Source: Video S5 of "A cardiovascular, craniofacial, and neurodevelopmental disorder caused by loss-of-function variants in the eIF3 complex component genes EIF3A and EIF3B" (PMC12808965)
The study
The authors study human variants in EIF3A and EIF3B, which encode core subunits of the eIF3 translation initiation complex, and use CRISPR-Cas9 to mutate the zebrafish orthologues eif3s10 and eif3ba.

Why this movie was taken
It is one of several example recordings of hearts at 3 days post-fertilization (72 hpf in the frame label), here a homozygous eif3s10 mutant (genotype inferred from file order and the 'Mut' label). The fluorescence is probably the myl7:EGFP heart reporter, shown in false colour (dark purple low, yellow high). Embryos were treated with PTU to block pigment. The single panel is PyHeart4Fish software output: cyan boxes mark the ventricle and red boxes the atrium, each with its area in µm²; smaller dashed boxes lie inside. Recording was 500 frames at 25 frames per second; the printed clock runs from 0.04 to about 20 s. Scale bar 50 µm.

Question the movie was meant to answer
What do the two chambers look like in this mutant, and how does each move over time?

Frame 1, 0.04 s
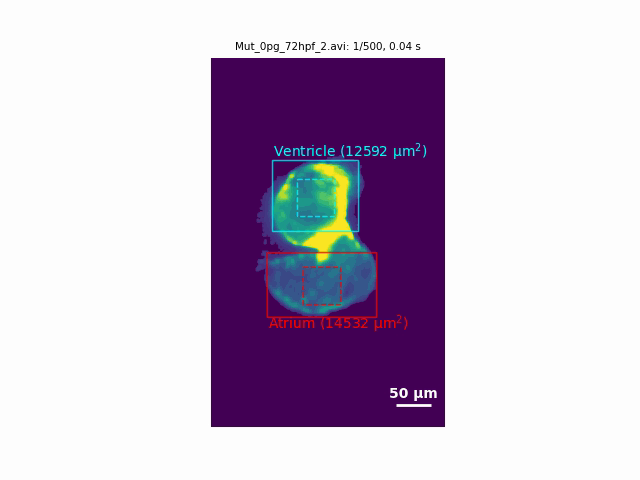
This is the two-chambered heart of a three-day zebrafish embryo, probably reported by myl7:EGFP, which marks cardiomyocytes but not blood or endocardium. Normally, pacemaker cells at the venous inflow trigger a wave of atrial contraction. Conduction slows at the atrioventricular canal, so the atrium can fill the ventricle before the ventricle ejects into the outflow tract. The movie probes whether this cycle survives loss of eif3s10, a core subunit of eIF3. Growing cardiomyocytes depend on translation to build sarcomeres, though maternal product may cover early development.

Here both chambers have formed and are separated by a waist at the canal. The ventricle is rounded with a stronger myocardial signal, while the atrium is broad and dim, as expected for its thinner wall. The brightest band, along one ventricular side and into the canal, probably reflects muscle seen edge-on or overlapping, with the display saturated, rather than higher expression. Neither chamber is plainly dilated. In a wild-type recording from the same study, the ventricular box ranges from about 8,900 to 17,000 µm² and the atrial box from about 10,800 to 17,500 µm², and both chambers here lie within those ranges (12,592 and 14,532 µm²). The nearly in-line chambers say little about looping, because the software lets the heart be rotated (PMC10126419) and the wild-type chambers are stacked too. The printed areas match the rectangular boxes, which include empty corners but cut off part of each chamber near the canal. Rhythm and contractility remain unknown until the walls move.

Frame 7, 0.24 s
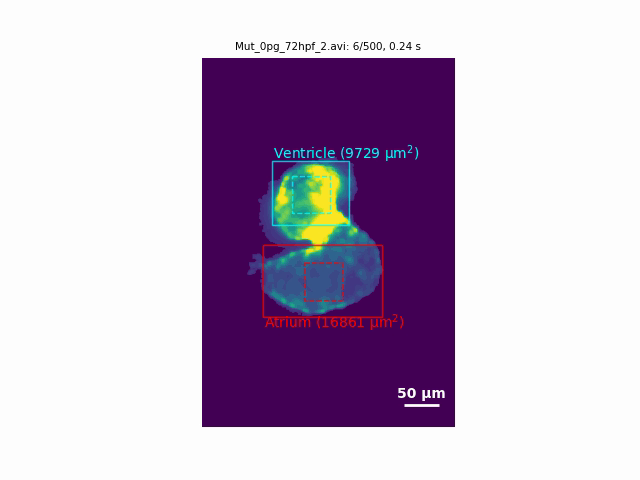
The ventricle is in systole while the atrium relaxes and fills, so the two chambers are working in opposite phase, as ordered atrioventricular conduction should make them. The ventricle's box area falls about 23%, steadily at first and then more slowly in the last step, so it is nearing end-systole. Shortening cardiomyocytes thicken and crowd together, which probably explains why the myl7 reporter signal spreads across the ventricular wall. The atrium's box grows about 16% and is still growing at 0.24 s, as its wall stretches and its centre dims. The canal is drawn toward the ventricle, which may help pull blood in from the veins.

This mutant myocardium therefore has sarcomeres able to contract. Backflow through the canal could also swell the atrium, but blood is unlabelled, so neither its source nor ejection can be seen.

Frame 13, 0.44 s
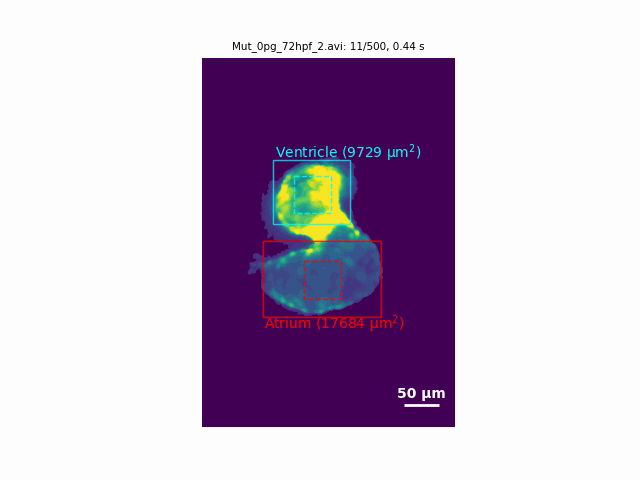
The ventricle passes through end-systole and starts to relax, while the atrium reaches its fullest state without yet contracting. Ventricular box area falls another 5%, to its lowest at 0.36 s, then climbs back by 0.44 s. The reporter signal is densest across the ventricle at the same moment, 0.36 s, and by 0.44 s has already faded, so relaxing cardiomyocytes explain the rebound better than rotation does. Because the rebound comes before any clear atrial contraction, it would reflect calcium re-uptake and elastic recoil rather than an atrial push.

The atrium gains a further 5% and plateaus from about 0.36 s. Most of that gain is on the canal side, as the ventricle draws the canal toward itself.

The ventricle shortened for at least 0.32 s. In a wild-type recording from the same study, the box shrinks in 0.20–0.24 s and a whole beat takes about 0.42 s, so this beat is probably slow, though temperature or anaesthesia could also slow it.

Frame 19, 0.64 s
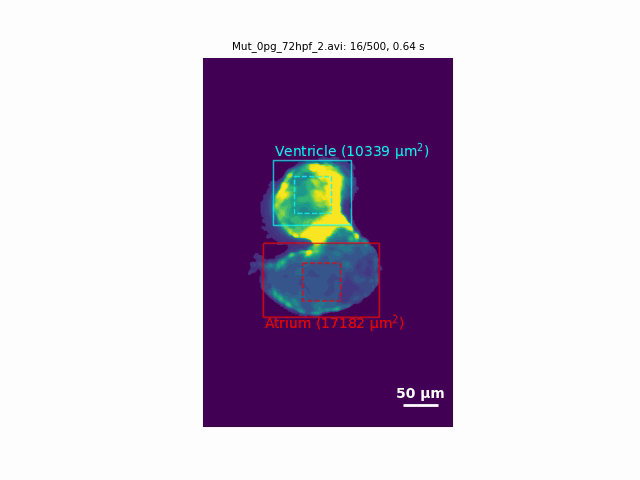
The heart is resting in diastole: the ventricle relaxes slowly while the atrium stays full and does not contract. Ventricular box area rises about 6%, mostly early, and the myl7 reporter dims across the chamber's centre as relaxing cardiomyocytes probably lengthen and thin. The atrium loses about 3–4% within 0.08 s, then only fluctuates. Its loss lies mainly on the canal side, so the canal is probably recoiling as the ventricle lengthens, perhaps with a little passive blood flow.

The ventricle remains roughly a fifth below its starting size, so most refilling probably awaits atrial contraction. That is also how the study's wild-type ventricle fills, but there the atrium contracts within about 0.1 s of the ventricle's smallest size, with almost no rest. Here about 0.3 s has passed. This cycle has already lasted at least 0.6 s, strengthening the case for a slow beat. Because the atrium is quiet too, the delay probably arises in pacemaker firing or atrial excitation rather than a block at the canal, though one cycle cannot show whether the mutation causes it.

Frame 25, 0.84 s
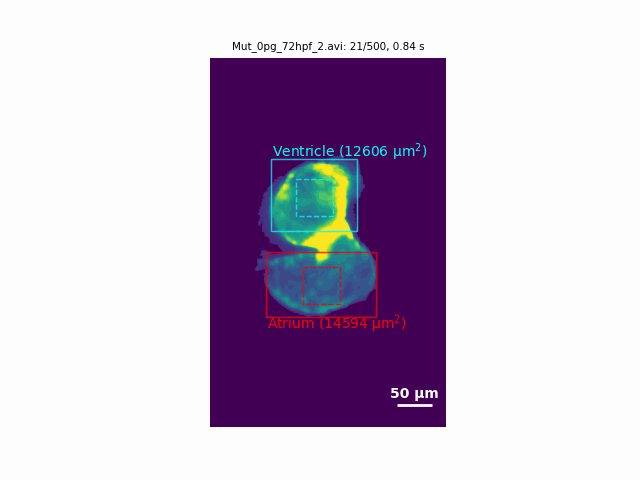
The atrium contracts and the ventricle fills, so atrial systole supplies the refilling that passive diastole had not. Contraction has a direction: at 0.68 s the atrial wall brightens at its end away from the canal's attachment, and at 0.72 s the wall facing the ventricle folds inward there. The notch then narrows toward the canal by 0.76 s and has closed by 0.80 s. The opposite end is dim when this starts, so shortening probably sweeps from the inflow side toward the ventricle, as in wild-type embryos (PMC3473062). The atrium's box area falls about 20% by 0.80 s. The ventricle's box grows about 26% over the whole rise and its centre dims as the wall stretches, although descent of the canal into the atrium contributes to both changes.

By 0.84 s the ventricle has shrunk about 3% and the atrium regrown about 7%, probably the start of the next ventricular systole. The 0.12 s or so from atrial folding to ventricular shortening fits slowed conduction at the canal and matches the study's wild-type recording.

This cycle takes about 0.8 s, near 75 beats per minute, against about 0.42 s in that wild-type heart. The chambers remain coupled one-to-one, which favours slow pacemaking over canal block. The ventricle is also smaller when full, about 13,000 against 17,000 µm².

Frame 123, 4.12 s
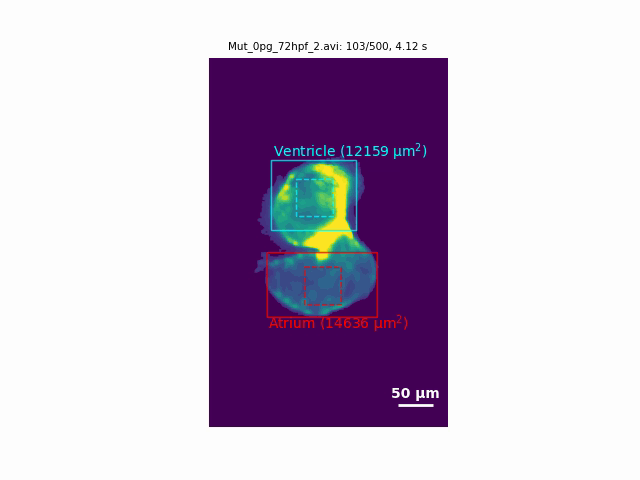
The heart keeps a steady, slow rhythm, with the same order of events and no visible change in the tissue. A beat from 3.32 to 4.12 s lasts about 0.8 s, and returning to the same early-systolic stage as at 0.84 s after 3.28 s fits four beats of about 0.82 s. This favours a regular pacemaker firing slowly, and the beat I followed still couples the chambers one-to-one.

The ventricle's box area again bottoms out near 9,200 µm², about 29% below its peak in the first beat, then recovers partly before atrial systole adds 15% within 0.08 s. The ventricle is therefore neither weakening nor enlarging over these seconds.

Atrial contraction repeats its direction. By 4.0 s the atrial wall facing the ventricle, on the side away from the canal's attachment, has folded inward and that end has brightened, while the opposite end is still dim. By 4.12 s the signal is more even. This probably reflects a contraction wave from the inflow side, though the inflow is not identified.

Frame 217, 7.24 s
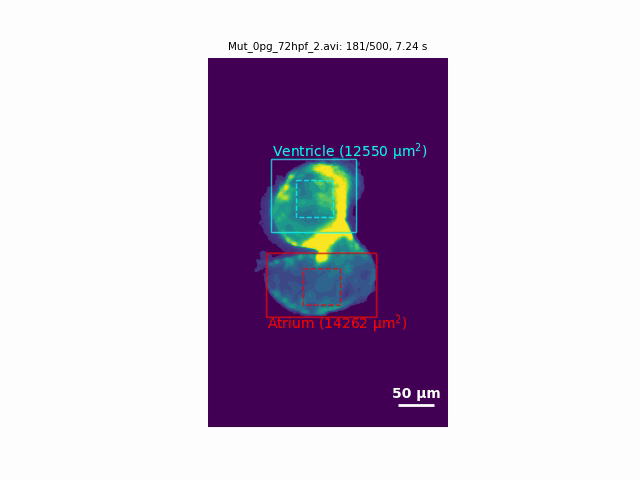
The mutant heart is pacing as before, with no lasting change in either chamber. A beat from 6.44 to 7.24 s again takes about 0.8 s, ending near end-diastole with the ventricle full and the canal pushed into the atrium. The ventricle's lowest box area, about 9,210 µm² at 6.76 s, equals that of the earlier beats, so contraction is not visibly failing. Defects in translation would probably act over hours rather than seconds.

The ventricle completes most of its outward-visible shortening, about 25% of box area, within 0.2 s. The box then shrinks only slightly more, but the myl7 reporter keeps spreading and brightening across the chamber until 6.76 s and then fades at once. The muscle is therefore probably still shortening and thickening for about 0.3 s, with no held plateau, before it relaxes. The atrium fills mainly during ventricular systole, then waits, full, until just after 7.04 s, which again favours late pacemaker firing.

At 7.12 s the same end of the atrium brightens and folds inward while the opposite end stays dim. This repeat strengthens the case for a directional contraction wave, although electrical activity is not measured.

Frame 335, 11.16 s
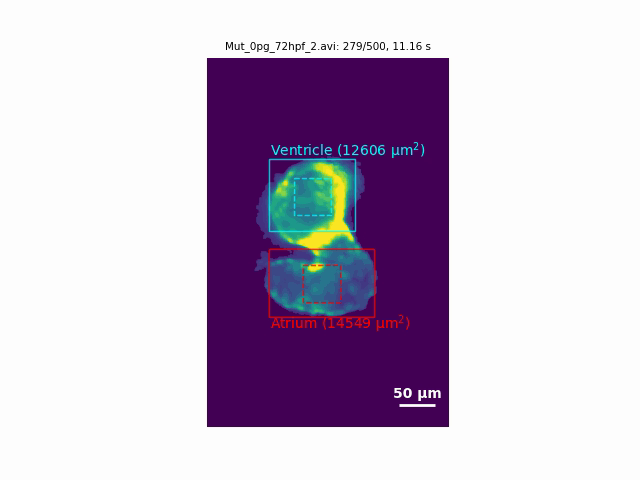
The mutant heart holds its slow one-to-one rhythm, and neither chamber's condition has changed. Inward folding of the atrial wall, seen in earlier beats at 0.72, 4.0 and 7.12 s, recurs at 11.08 s. Counting from 4.0 s, this fits nine beats of about 0.79 s, so a regular pacemaker firing slowly still explains the rate better than intermittent block.

The ventricle shortens to a box area of about 9,250 µm², close to the earlier beats, and partly relaxes by 10.96 s. Atrial systole then adds about 13% to the ventricle between 11.08 and 11.16 s as the atrium loses about 12%. The ventricle therefore still depends on this late push for much of its refilling.

The atrial fold starts as a notch away from the canal's attachment, then narrows and sits closer to the canal. That fits contraction sweeping toward the ventricle, though canal descent could also close the notch. Output is probably low on two counts: the rate is about half that of the study's wild-type recording, and each beat shrinks the ventricular box by under 30%, against about 48% there. Blood flow itself is not visible.

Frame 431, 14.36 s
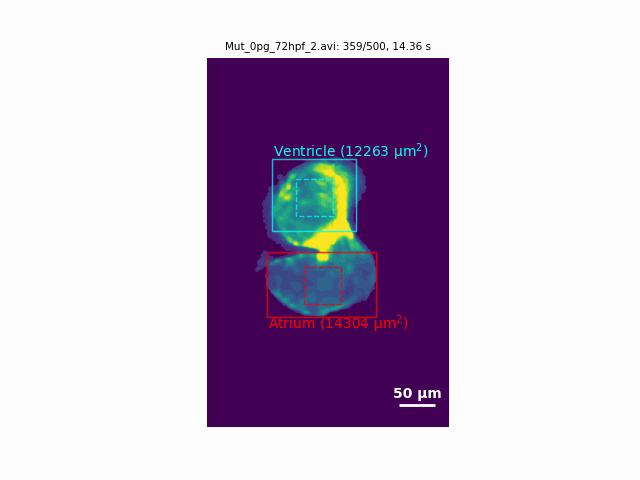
The mutant heart keeps its slow, one-to-one rhythm, and neither chamber shows lasting change. Its infolded atrium at 14.28 s matches the stage at 11.12 s, and the 3.16 s between them fits four beats of 0.79 s, so pacing is still regular. The ventricle shortens most within the first 0.2 s, continues more slowly, and bottoms out near 9,400 µm² at 13.88 s, as the reporter signal peaks across it, so contraction is not visibly fading.

At 14.16 s the atrial wall brightens at its end away from the canal's attachment, while the opposite end stays dim and the atrium is still full. Since the canal has not yet descended, this local brightening probably marks cardiomyocytes starting to shorten there, which strengthens the case for a contraction wave beginning at that end.

The ventricle regains only about a quarter of its box area before 14.16 s and the rest by 14.28 s, with canal movement contributing. The atrium's box is smallest at 14.32 s, about 23% below its value at 14.16 s, and is regrowing by 14.36 s. In the study's wild-type recording it falls about 38%, with a similar inward fold, so atrial emptying is probably weaker here, though a box cannot give volume.

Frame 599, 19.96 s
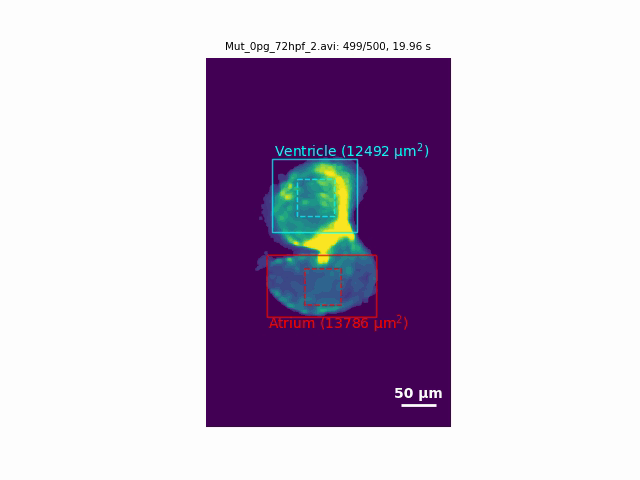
The mutant heart ends the recording as it began, beating slowly and regularly with each visible atrial contraction filling the ventricle. Its infolded-atrium stage returns at 19.88 s, 5.6 s after the last, fitting seven beats of 0.80 s. Both chambers' box areas at 19.96 s are within 4% of those at the matching stage, 14.36 s, so there is no sign of progressive dilation.

The ventricle is nearly idle in late diastole, gaining about 1% from 19.68 to 19.76 s. It then gains 17% by 19.88 s as the atrial wall folds inward, but only 3% more by 19.96 s. The atrium's box loses about 11% in each of these last two steps, probably because it misses the fold at first and later records canal descent, so true emptying may be earlier than the box suggests.

Across 20 s, ordered contraction survives in this mutant, but it is slow and shallow. Beside the study's wild-type recording, the beat is about twice as long, and the ventricle reaches a smaller full size (about 13,000 against 17,000 µm²) while emptying to nearly the same size. The weaker stroke is therefore at least partly a ventricle that fills less. One wild-type heart is a small comparison, and tying these defects to eif3s10 loss needs more genotyped siblings.

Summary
This two-chambered embryonic heart moves by waves of cardiomyocyte shortening. The atrium contracts first and tops up the ventricle, which shortens after a delay at the atrioventricular canal. In this mutant that sequence persists. In the first beat, the ventricle shortened from 0.04 s to its minimum at 0.36 s while the atrium refilled. The ventricle then relaxed partway and both chambers were quiet until about 0.68 s, when the atrium contracted from one end and the ventricle filled. The ventricle began shortening again by 0.84 s. In each beat the ventricular box shrinks mostly within 0.2 s, but the muscle signal keeps condensing for about 0.35 s and then fades at once, so systole has no held plateau.

The rhythm stayed regular: 25 ventricular contractions came every 0.76–0.84 s, averaging 0.80 s or 75 beats per minute, with no pause. Ventricular minima in the beats I followed stayed near 9,200–9,400 µm², so contraction did not visibly weaken.

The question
The movie answers the question clearly for motion, less so for structure. Both chambers are formed and joined by a canal, with a rounded, stronger-signal ventricle and a broad, dim atrium (0.04 s). They move in opposite phase: the ventricle is small and the atrium full at 0.44 s, with the reverse near 4.12 and 19.96 s. Beside a wild-type recording from the same study, labelled for the same age and imaging series, this heart is slow and shallow. The wild-type beat takes 0.42 s, its ventricular box falls about 48% against 27–29% here, and its atrial box about 38% against about 23%. The mutant ventricle empties to nearly the wild-type size but fills to only about 13,000 µm² against 17,000 µm², so it is small when full rather than dilated. A second wild-type recording beats every 0.46 s, and another recording labelled mutant every 0.9 s. Boxes include empty corners and cut off tissue near the canal, one rotatable view cannot establish volume or looping, and blood is unlabelled. With so few hearts, attribution to eif3s10 loss remains provisional.

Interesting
1. The extra beat time lies mostly between the end of ventricular shortening and the next atrial contraction (0.36–0.68 s), a pause almost absent in wild type. The delay from atrial folding to ventricular shortening is about 0.12 s in both. This suggests that late pacemaker firing, not canal block, sets the slow rate. I am fairly confident. Calcium or voltage imaging of the inflow in mutants and siblings, at matched temperature and anaesthetic, would test this, as would pacing mutants faster.

2. Atrial brightening and folding begin repeatedly at the end away from the canal's attachment (0.68–0.72, 7.12, 14.16 s). Normal embryonic contraction starts at the inflow, where Isl1-positive cells lie (PMC3473062), and the wild-type atrium here also folds from one end. A faint spur at that end (0.44 s) could be inflow myocardium or scattered light. I am fairly confident in the direction, but not in the spur's identity. An Isl1 marker with light-sheet imaging would test it.

3. The ventricle gains little in late diastole, then 17% within 0.12 s of atrial contraction (19.76–19.88 s). The wild-type ventricle also refills almost entirely with atrial contraction, so this dependence is not a defect. What differs is that the mutant fills less despite having longer to do so, which could reflect a small or stiff ventricle or a weak atrial push. I am moderately confident in the shortfall and unsure of its cause. Red-cell tracking with three-dimensional volumes and wall-strain measurement would separate these.

